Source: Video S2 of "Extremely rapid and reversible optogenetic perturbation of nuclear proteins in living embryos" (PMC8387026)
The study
The authors adapt LEXY, a blue-light-controlled protein tag, for living Drosophila embryos. The tag has a light-sensitive LOV2 domain with a nuclear export signal hidden in its last helix; blue light is meant to unfold the helix and expose the signal. They fuse versions of the tag to the endogenous transcription factor Twist, a regulator of mesoderm development, to control when it is in the nucleus.

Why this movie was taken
It is part of testing how the tag behaves in living embryos. It shows cells in the posterior half of a stage 11-12 embryo carrying Twist-mCherry-iLEXYs (the LOV2 V416L variant). The single greyscale channel is mCherry, so brightness reports where tagged Twist is. A nuclear marker (H2B-iRFP670) is co-expressed but not shown. Live confocal imaging; imaging mCherry does not itself activate the tag, which is switched with a 458 nm laser. Labels give blue light ON or OFF and a clock (h:min:s); the last frame reads 02:10:00. Scale bar 20 µm.

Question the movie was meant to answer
Where in the cells is tagged Twist with blue light on and after it is switched off, does this change, and over what time?

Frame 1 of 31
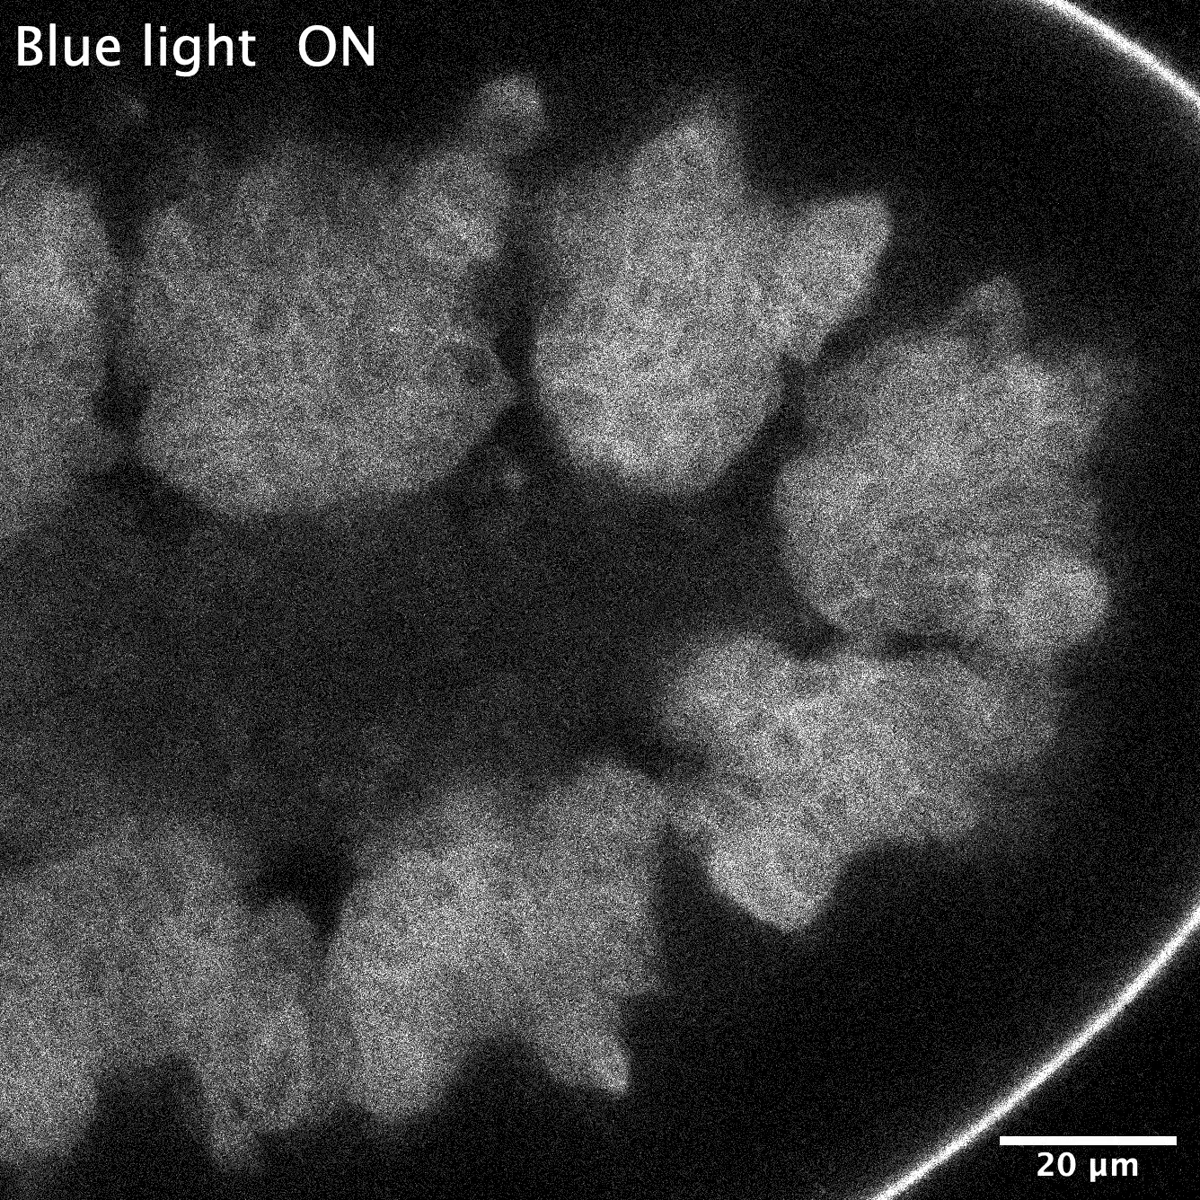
The mesoderm of this stage 11-12 embryo is arranged in segmentally repeated blocks around the curve of the posterior germ band, and these cells stand out because they make the endogenously tagged Twist; the surrounding tissue has little signal. Twist is a bHLH transcription factor that binds enhancers of mesodermal genes, so it normally resides in the nucleus, where its dose helps shape muscle fate. The tag adds a switch. In the dark, LOV2 keeps the export signal folded in its Jα helix; blue light forms a flavin-cysteine bond that loosens the helix, and the export receptor CRM1 should then carry Twist out. Bond decay lets the helix refold. In purified LOV2, V416L slows that decay about 78-fold, to a time constant near 72 min (PMC3867380), but LOV2 tags can relax some tenfold faster inside cells (PMC7547724), so recovery could take anything from several minutes to over an hour.

Blue light is on here, and Twist is not concentrated in nuclei: mCherry is spread through each block, which is mottled by faint, darker rounded patches that are probably nuclei, the clearest about 20% dimmer than their surroundings. This fits export outpacing import, with Twist held mostly in the cytoplasm, although without the H2B channel I cannot quantify how much remains nuclear. Switching the light off will test whether, and how fast, it returns.

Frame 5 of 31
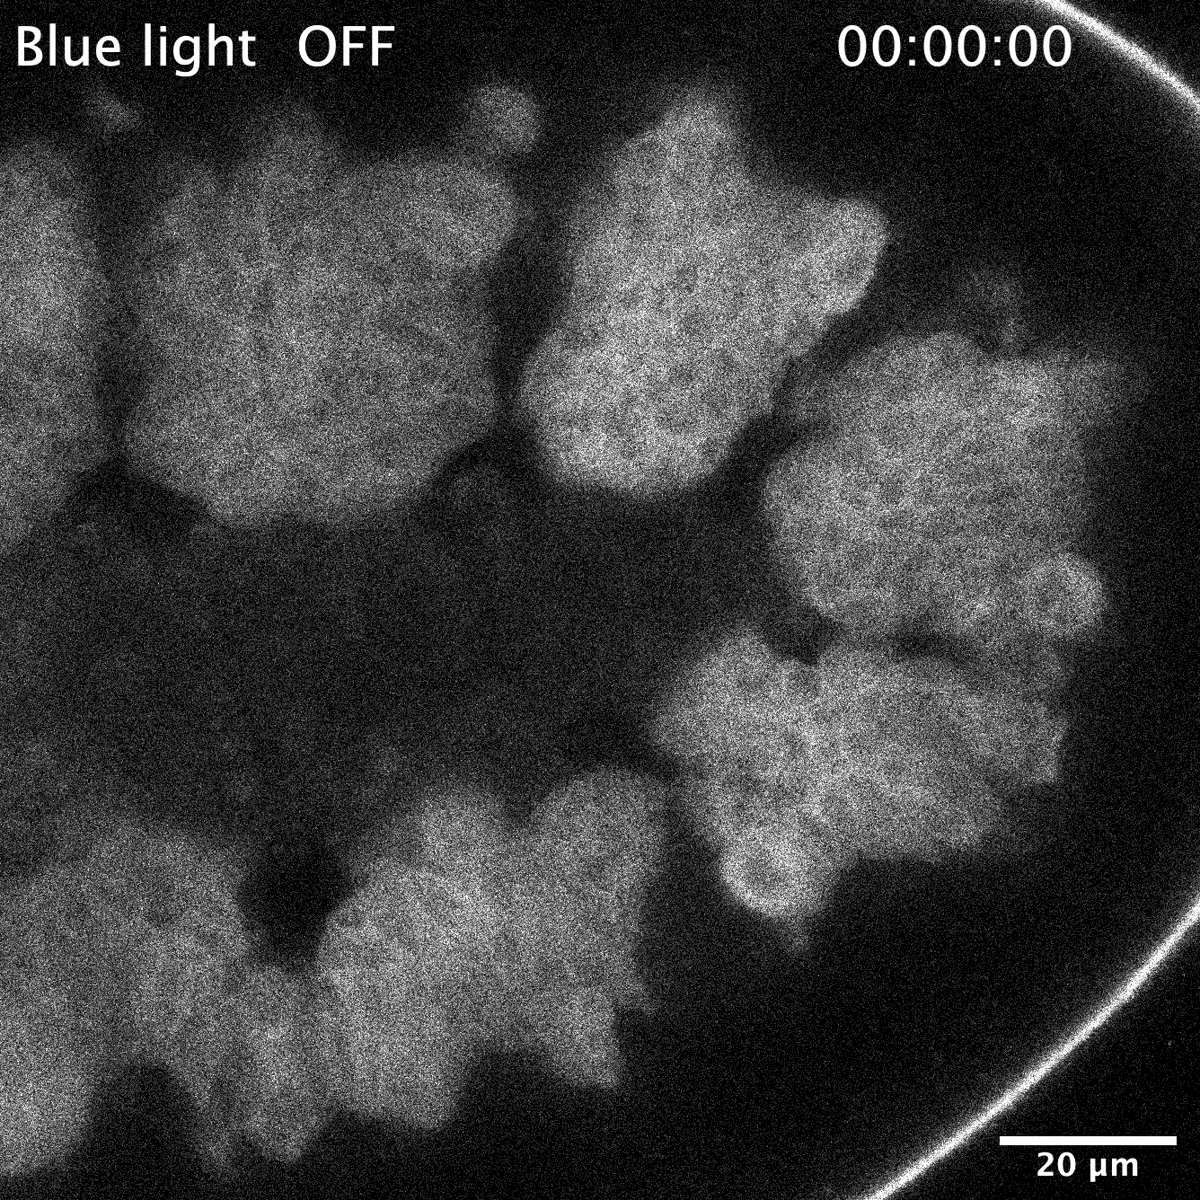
Twist stays out of the nuclei for the whole illuminated phase, so export and import have probably already reached a steady balance. The light has only just gone off (clock 00:00:00), and this frame is the starting point for recovery: lit-state LOV2 has had no time to decay, and no return to nuclei is visible yet. mCherry still fills the mesodermal blocks, with small rounded darker areas inside. The depletion is clearest in two rounded cells at the outer edges of the posterior blocks, where a bright cytoplasmic rim now surrounds a darker centre, most likely the nucleus. Those rims became distinct during constant light, so the cells probably moved into the optical plane rather than exporting more Twist.

The blocks also change outline slightly as edge cells shift, which fits living mesoderm that keeps rearranging. mCherry shows no obvious overall loss, so a sizeable cytoplasmic pool is available for re-import.

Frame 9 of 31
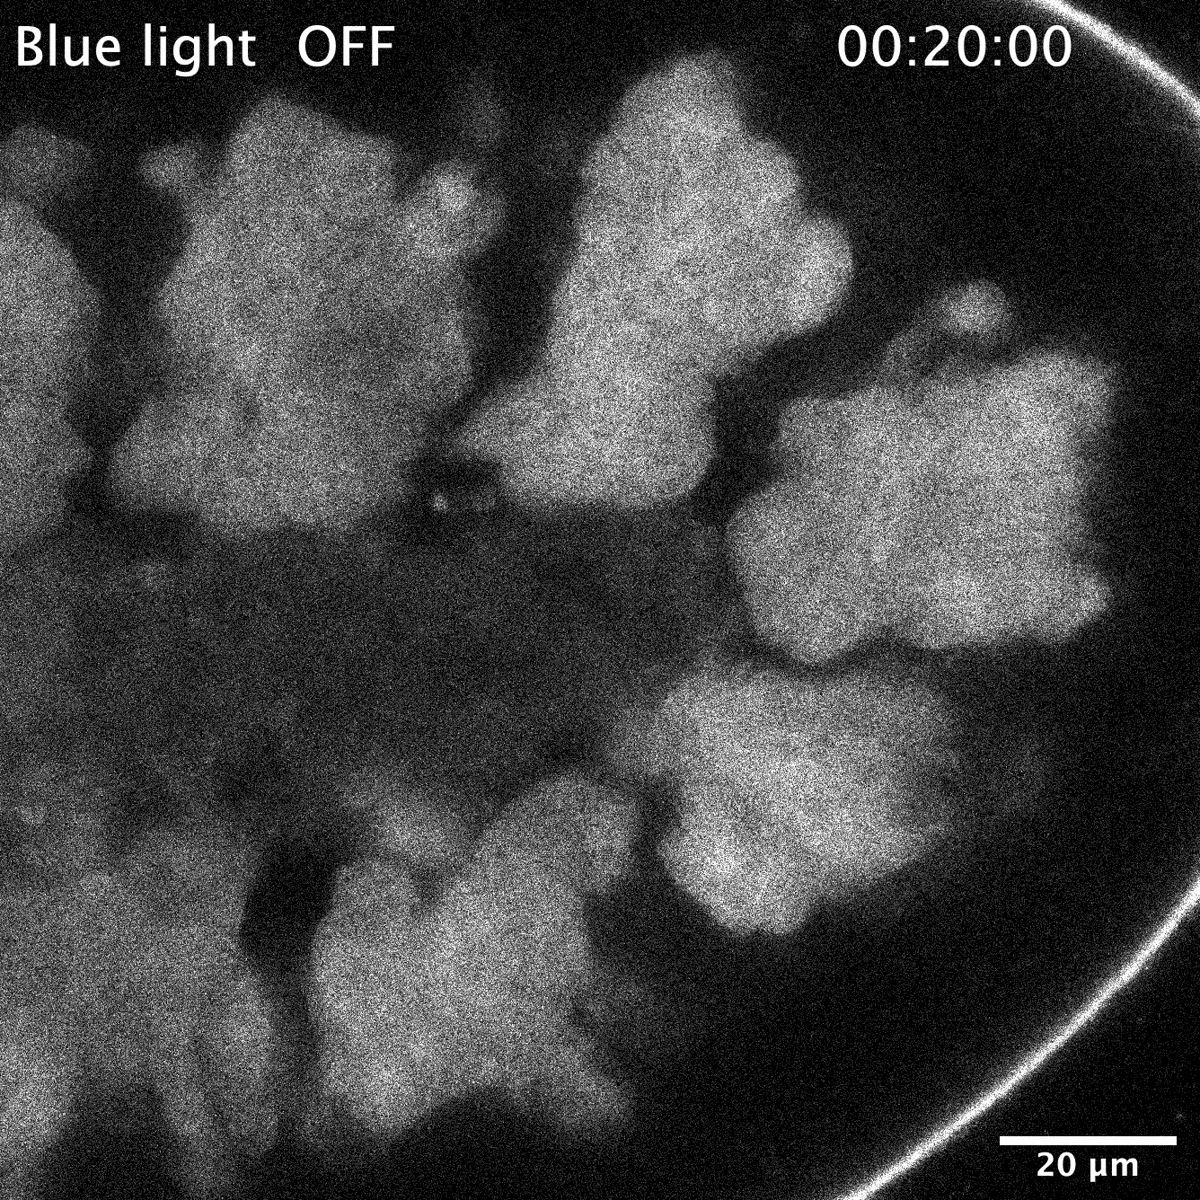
Tagged Twist is re-entering the nuclei in the dark, but slowly. At light-off, the darker nuclear patches still mottled the blocks. They are fainter by 5-10 min, and by 20 min most blocks are nearly even, so nuclear Twist has probably risen to about the cytoplasmic level. This is a midpoint of recovery: as LOV2 molecules decay one by one, the export signal is buried again and import gains on CRM1-driven export. Most cells show no clear nuclear enrichment yet. A few edge cells have a compact brighter spot, such as one on an anterior block, which may be a nucleus slightly ahead or just a change of plane.

The same fading across several blocks with still-sharp outlines argues against defocus alone. The rimmed cells lost their dark centres too, but they also moved, so they are weaker evidence. The lag fits slow V416L decay limiting re-entry. Meanwhile the mesoderm keeps rearranging, with gaps between some posterior blocks becoming clearer.

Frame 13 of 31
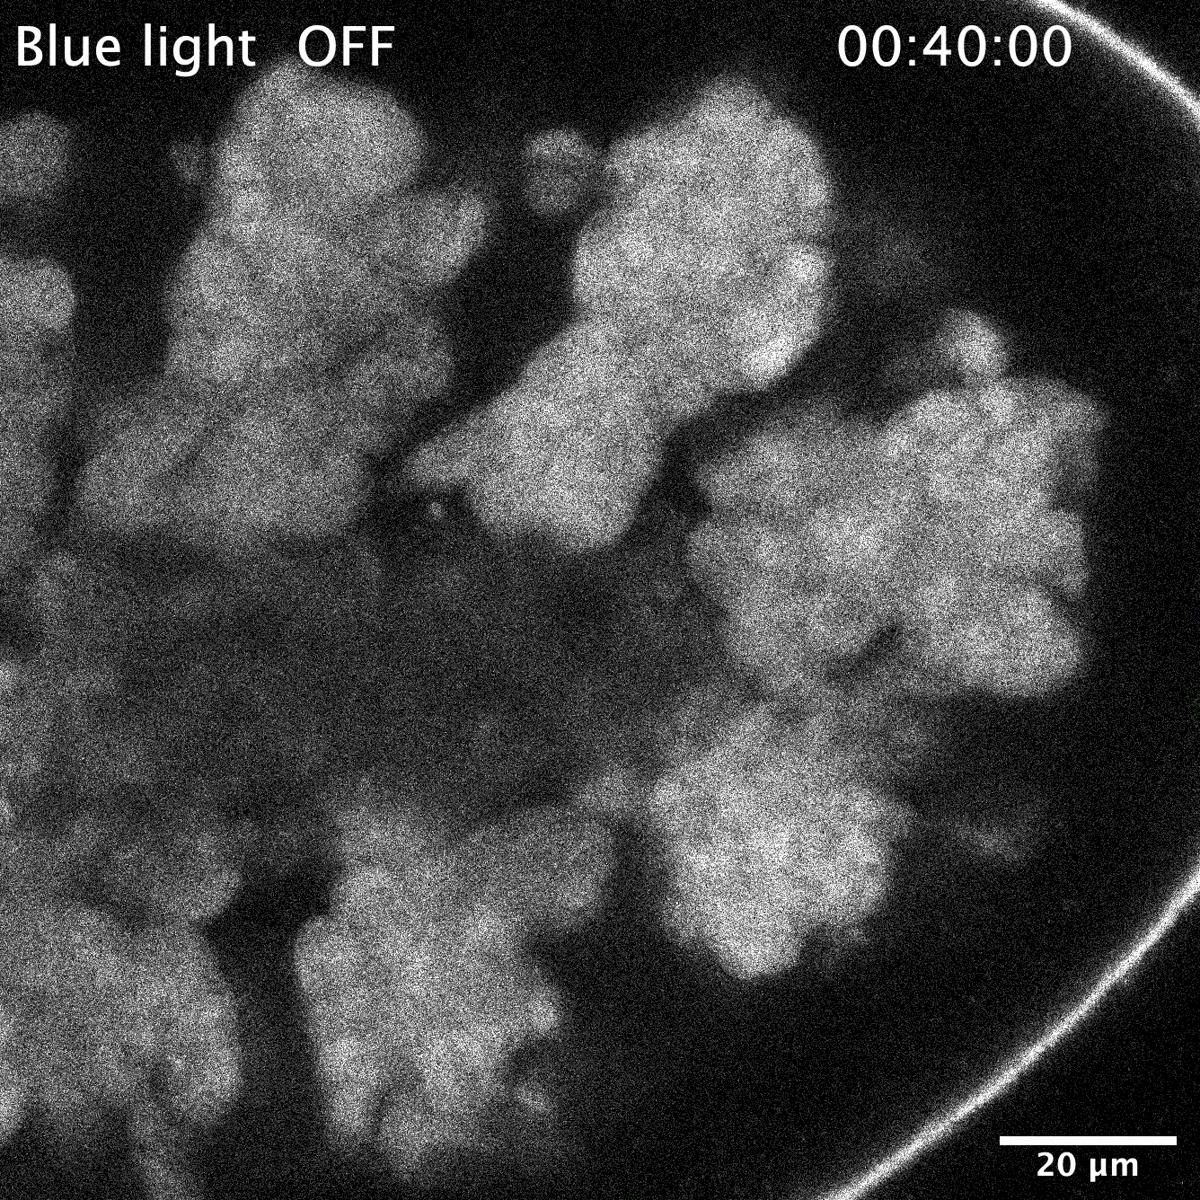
Twist is now passing from an even distribution to a weak nuclear excess, so import has probably begun to outrun the remaining export. The blocks were almost uniform at 20-25 min. By 35-40 min compact brighter patches about 3-4 µm across, of nuclear size, mottle several blocks, most clearly the posterior ones. This reverses the pattern under blue light, when such patches were darker than their surroundings. The contrast is still low and uneven, and without the H2B channel some patches could be overlapping cells. One rounded cell newly visible beside an anterior block still looks darker at its centre.

Slow tag decay alone could explain this lag: with the 72 min time constant of purified V416L LOV2 (PMC3867380), more than half the tags would still be lit at 40 min. If decay is about tenfold faster in cells, as found for another slow LOV2 variant (PMC7547724), few would be, and slow import or residual dark-state export would have to contribute. Meanwhile the mesoderm keeps remodelling: blocks become more lobed, and a cleft opens in the posterior-most block.

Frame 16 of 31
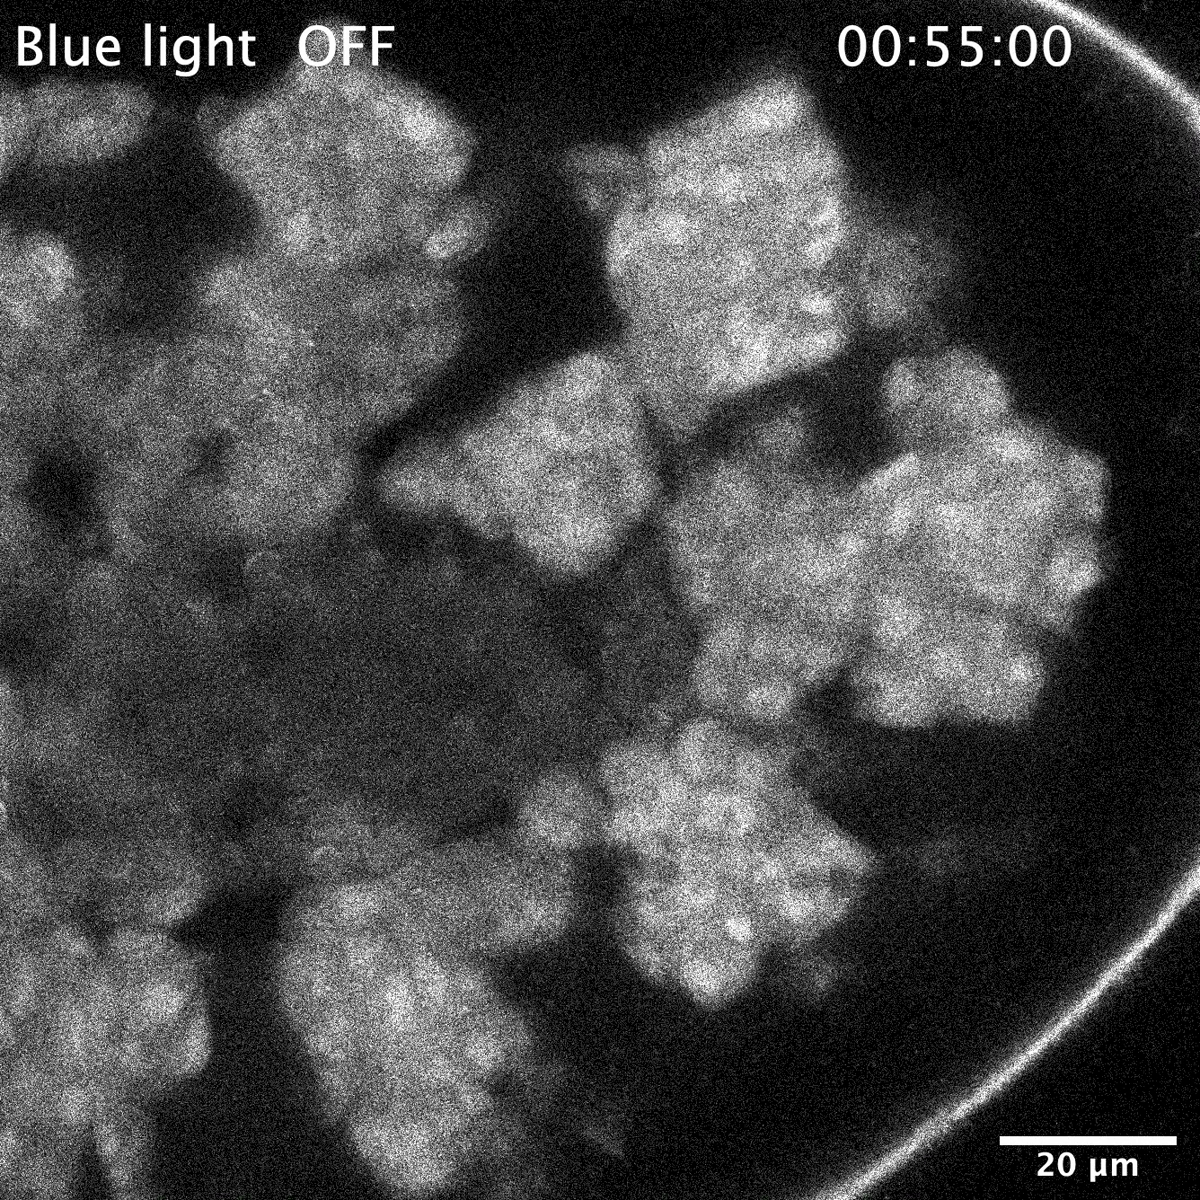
Twist keeps building up in nuclei, gradually rather than in a sudden switch. Compact patches of nuclear size, only faintly brighter than their surroundings at 40 min, are more distinct by 50-55 min and now appear in anterior blocks too. They are clearest in the lobed ventral-side posterior block, where several neighbouring cells show them. Because the signal between patches stays well above the surrounding tissue, much Twist is probably still cytoplasmic. Import therefore exceeds export only modestly, consistent with tags that are still lit, slow import, residual dark-state export, or a mixture. New Twist made in the dark could also contribute.

A few very bright spots, such as one at the posterior block's edge at 50 min, fade or shift within a frame, so I would not count them as faster import; cells moving through the plane or dying could produce them.

The mesoderm is also subdividing: the neck within one elongated block narrows until its two lobes barely touch, and the notch in the posterior-most block widens. At the same time the tissue begins to slide slowly around the posterior pole, about 4 µm posteriorly on the dorsal side and 4-6 µm anteriorly on the ventral side over these 15 min. That could be the start of germ-band retraction, although local regrouping is not excluded.

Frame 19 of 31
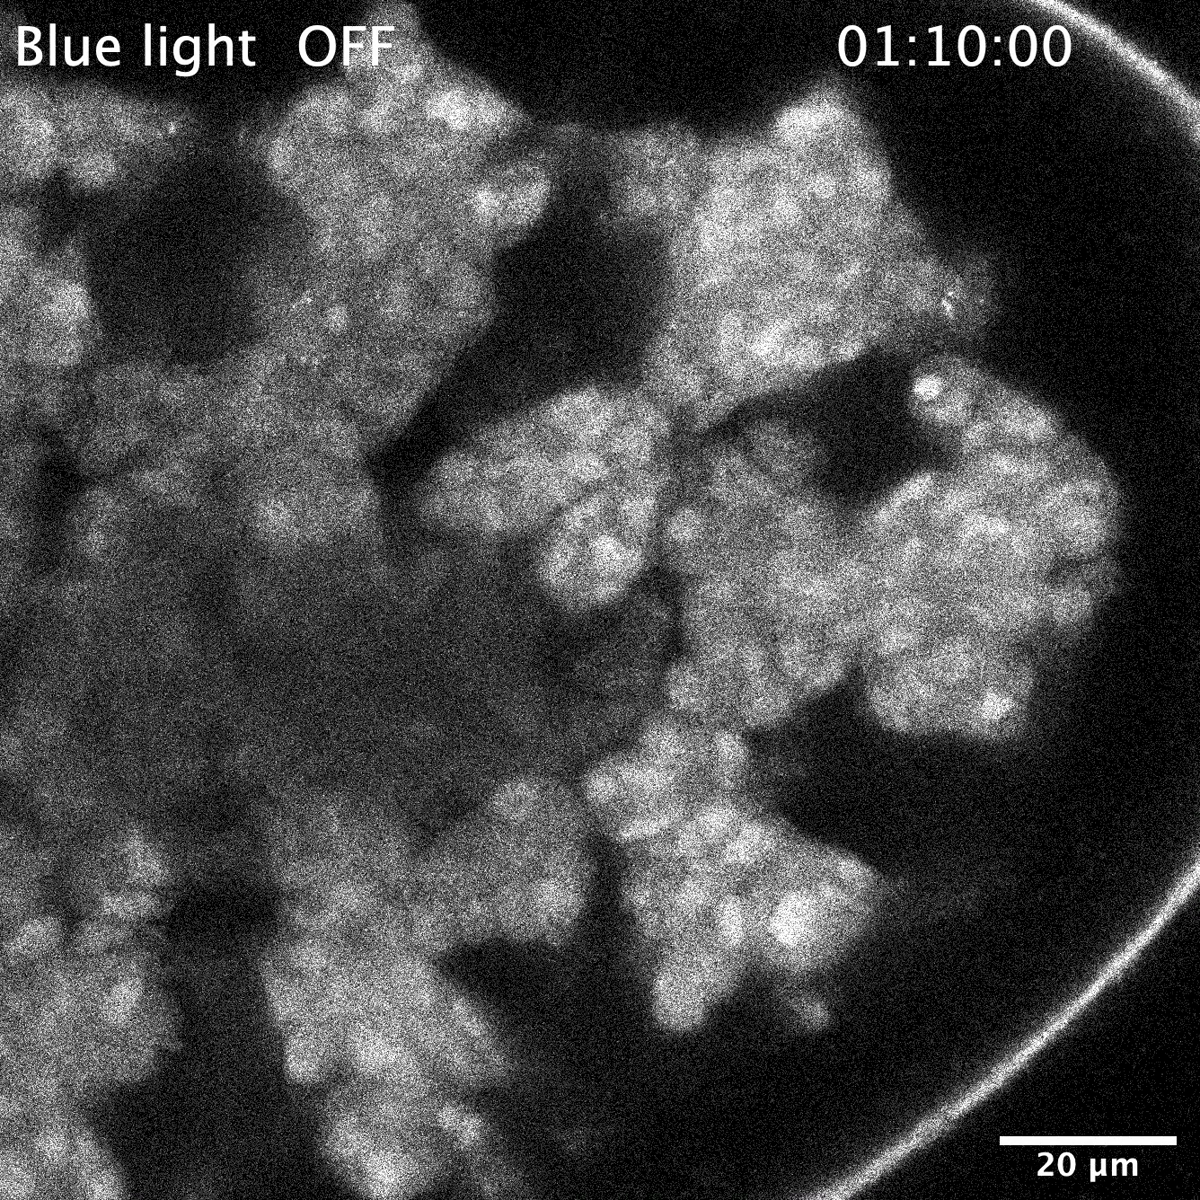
Nuclear Twist is still rising at 70 min, and the sorting is now plain in individual cells. Rounded, nucleus-sized patches stand out from darker surroundings in most posterior blocks and in more anterior ones, where at 55 min many were barely resolved. The gain is gradual over these 15 min, so recovery has not clearly plateaued. A rise this late is what slow LOV2 decay would give if the tag behaves as purified V416L does; if it relaxes faster in cells, slow import, residual dark-state export or newly made Twist must account for it, and the movie cannot separate these. Cytoplasmic mCherry remains well above that of neighbouring tissue, so a large pool is still outside the nuclei.

One rounded cell in the ventral-side block stays unusually bright at 65-70 min; it may be rounding up or dying, so it is poor evidence for faster import.

The small central block is also dividing: a cleft, clear from 65 min, sets off a rounded cell cluster at its inner edge. This is probably mesodermal cells regrouping, although tissue shifting through the optical plane could exaggerate it. Dorsal-side blocks keep sliding posteriorly, another 5-6 µm in 15 min.

